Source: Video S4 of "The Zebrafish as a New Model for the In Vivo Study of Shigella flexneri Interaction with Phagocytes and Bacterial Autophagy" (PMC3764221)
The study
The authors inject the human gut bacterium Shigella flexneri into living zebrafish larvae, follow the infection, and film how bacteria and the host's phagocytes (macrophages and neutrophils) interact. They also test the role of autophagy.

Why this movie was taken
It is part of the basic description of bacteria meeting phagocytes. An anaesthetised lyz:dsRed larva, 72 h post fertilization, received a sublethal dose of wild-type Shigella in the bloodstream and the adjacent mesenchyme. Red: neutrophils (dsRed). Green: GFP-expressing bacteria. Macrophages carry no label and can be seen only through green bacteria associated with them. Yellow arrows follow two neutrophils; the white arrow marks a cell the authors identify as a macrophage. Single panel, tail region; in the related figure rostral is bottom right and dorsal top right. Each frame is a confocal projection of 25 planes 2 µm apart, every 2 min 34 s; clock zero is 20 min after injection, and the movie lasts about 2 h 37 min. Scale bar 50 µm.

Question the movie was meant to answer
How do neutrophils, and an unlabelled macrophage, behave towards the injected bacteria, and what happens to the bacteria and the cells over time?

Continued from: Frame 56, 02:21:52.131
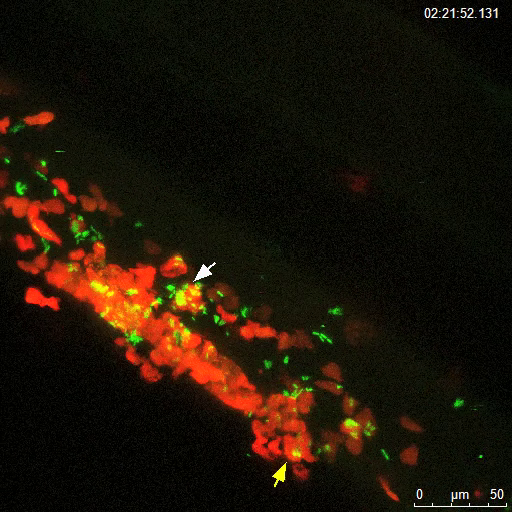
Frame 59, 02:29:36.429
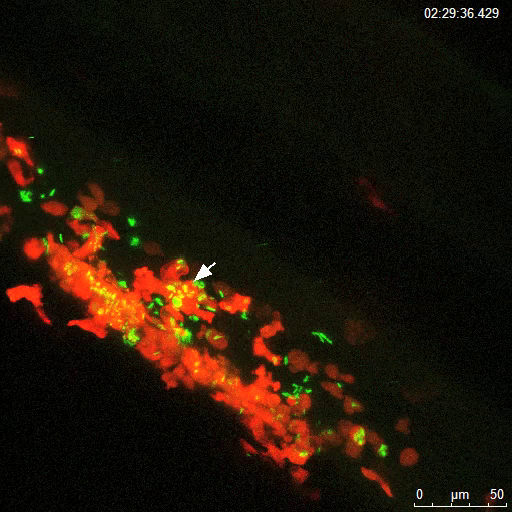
Neutrophils have re-covered the macrophage remnant without consuming its core. From 2:24 GFP-bearing dsRed lobes encircle the round GFP body, still about 5 µm wide at 2:29, as more neutrophils press in. This fits neutrophils stripping bacteria from around a resistant core, though projection hides whether they enclose it.

The spiky ventral clump, earlier left exposed, gains dsRed overlap at 2:24 and then rounds up, suggesting partial engulfment. In the main cluster, GFP patches become finer speckles amid mottled dsRed; neutrophils may be digesting or dividing cargo, or fragmenting. Others ventrally stretch long protrusions, so motility persists.

Rostrally, a branched GFP strand at 2:24 is replaced by a compact, dsRed-negative clump by 2:27, perhaps bacteria gathered by an unlabelled phagocyte. Within the dorsal band's outline, the single rod seen at the start has become a branched chain about 13 µm across and is still lengthening: a bare microcolony, so at least some bacteria are alive and dividing. The dorsal clumps seen at 2:21 are gone by 2:24, consistent with blood transport.

The followed neutrophil is no longer arrowed or outlined among its neighbours, but a small GFP patch stays where it sat, so loss of the cell is not shown.

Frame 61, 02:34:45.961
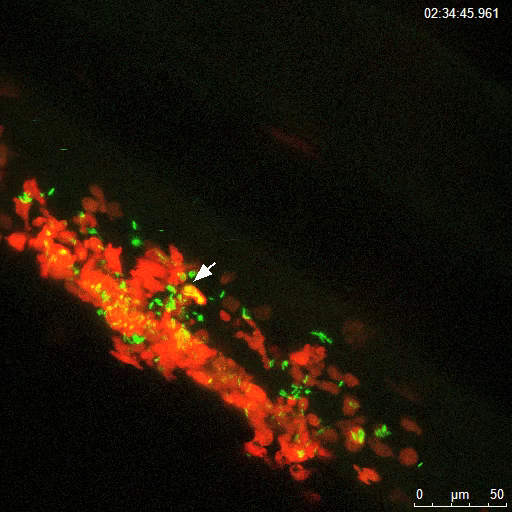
Neutrophils let go of the macrophage remnant again, and this time its core loses its shape. By 2:32 the surrounding dsRed has receded and the round GFP body is bare; by 2:34 only an irregular patch of short GFP pieces remains. On its rostral side lies a compact dsRed body about 14 µm long with GFP throughout, probably a neutrophil packed with bacteria or bacterial debris taken from here. Its contracted shape could also mean it is failing. Other neutrophils mass caudally and dorsally.

The spiky ventral clump is bare again from 2:32, so the partial engulfment inferred earlier did not hold. Caudally, a neutrophil reaches a bacterial clump by 2:32 and stays, while a nearby speckled GFP body spreads and largely disappears, perhaps an unlabelled phagocyte breaking up or moving away.

The rostral clump shifts about 10 µm dorsally and loosens into rods; an unlabelled phagocyte could be carrying it. The dividing microcolony within the dorsal band's outline remains bare although neutrophils gather nearby, so clearance is still incomplete and some bacteria escape it.

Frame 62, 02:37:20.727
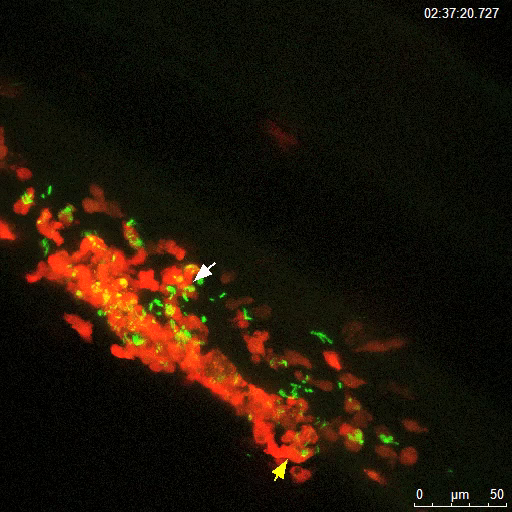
Neutrophils end the movie still active, with the macrophage reduced to scattered remains. Its irregular GFP patch has separated into short pieces and a round body about 5 µm wide, now overlapped by dsRed, consistent with piecemeal uptake. The compact, GFP-filled neutrophil beside it is gone. A neutrophil with a GFP-lined edge now lies just dorsal; if it is the same cell, it moved and was not failing, but lysis or replacement is possible.

Caudally, a neutrophil now spans the previously bare GFP body and rod, suggesting capture in progress, and a speckled GFP body is compact again near where one had spread. Neutrophils pack into the main cluster and leave exposed rods at its caudal end. The authors' arrow again marks the followed neutrophil beside a GFP patch, so by their tracking it survived its earlier loss from view, with about a quarter of the GFP it held at 51 minutes.

The spiky clump remains bare. So does the dorsal microcolony, one rod at the start and now a chain about 14 µm across with roughly three to four times the GFP, which shows that it is alive and growing. Nearly three hours after injection, neutrophils have dimmed most of their cargo without clearing the infection.

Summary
Unlabelled macrophages and dsRed neutrophils share the job of taking up Shigella, which lacks flagella and depends on blood flow or host cells for transport. At 0:00, 20 minutes after injection, neutrophils in the ventral tail are already heavily loaded (about 40% of dsRed area carries GFP) and many bacteria are free. Neutrophils keep arriving, and some cross the dorsal trunk around 0:51. Their cargo dims: the loaded share falls to about 23% by 0:25 and 12% at the end, while free bacteria stay bright, so killing and digestion, or quenching in acid phagosomes, are likelier than bleaching. The macrophage stays put; its bacteria pack densely by 0:33 and form a smooth, round body by 1:17. Neutrophils repeatedly cover and release it until about 1:48, then hold it longer as it breaks up (1:56 onward); by 2:37 only scattered pieces remain. The dorsal band, probably bacteria in blood, falls from about 120 dashes to about half by 0:25 and about ten by the end. Rods in tissue become fewer but persist, and one grows into a bare microcolony, so clearance is incomplete.

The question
The movie answers partly. Neutrophils seek out bacteria, probably engulf many (a rod fan is captured at 0:56 and stays captured), and contact the infected macrophage from 0:18 onward. Cargo does not necessarily kill them: the rostral followed neutrophil keeps changing shape and, by the authors' tracking, survives to 2:37 while losing about three-quarters of the GFP it held at 0:51. The caudal one joins the cluster or lyses after 1:33; its fate is unknown. The macrophage gathers bacteria, rounds up and disperses under neutrophil contact. Rounding is not yet death: in the authors' Video S5 a labelled infected macrophage stayed round for over an hour and a half before losing its label. Dispersal fits death and scavenging, a neutrophil role reported from this model (PMC5894947). Without a macrophage or death marker, and in a 50 µm projection, neither death nor full engulfment is proven.

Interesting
1. Neutrophils repeatedly cover and release the rounded macrophage (0:25–1:48) before it breaks up. It may be too large or adherent to swallow whole, or still alive, so neutrophils take it in pieces only later. The authors' Video S6 shows the same order: repeated contact, then abrupt division among neutrophils. I am fairly sure of the reversible contact, less of the stripping. A macrophage reporter, a death dye and fast three-dimensional imaging would test it.

2. One bacterium grows in plain view. A stationary single rod at 0:00 bends into two by about 0:46 and becomes a branched chain about 14 µm across by 2:37, with three to four times the GFP, doubling roughly every 75–90 minutes. Neutrophils cross it at 0:31 and 0:49 without taking it. Growth is clear; why it escapes is not. It may lie in another layer or inside an unlabelled cell. Single-plane imaging with an endothelial label and outside-only staining would tell.

3. Bacteria in the dorsal band disappear faster than those in tissue. The loss is real, since remaining dashes are as bright as before, but its cause is not shown. Bacteria could adhere elsewhere; in zebrafish, macrophages and scavenger endothelial cells of the caudal vein both remove blood-borne nanoparticles (PMC9665412). Labelled vessels, macrophage depletion and whole-larva bacterial counts would distinguish clearance from redistribution.

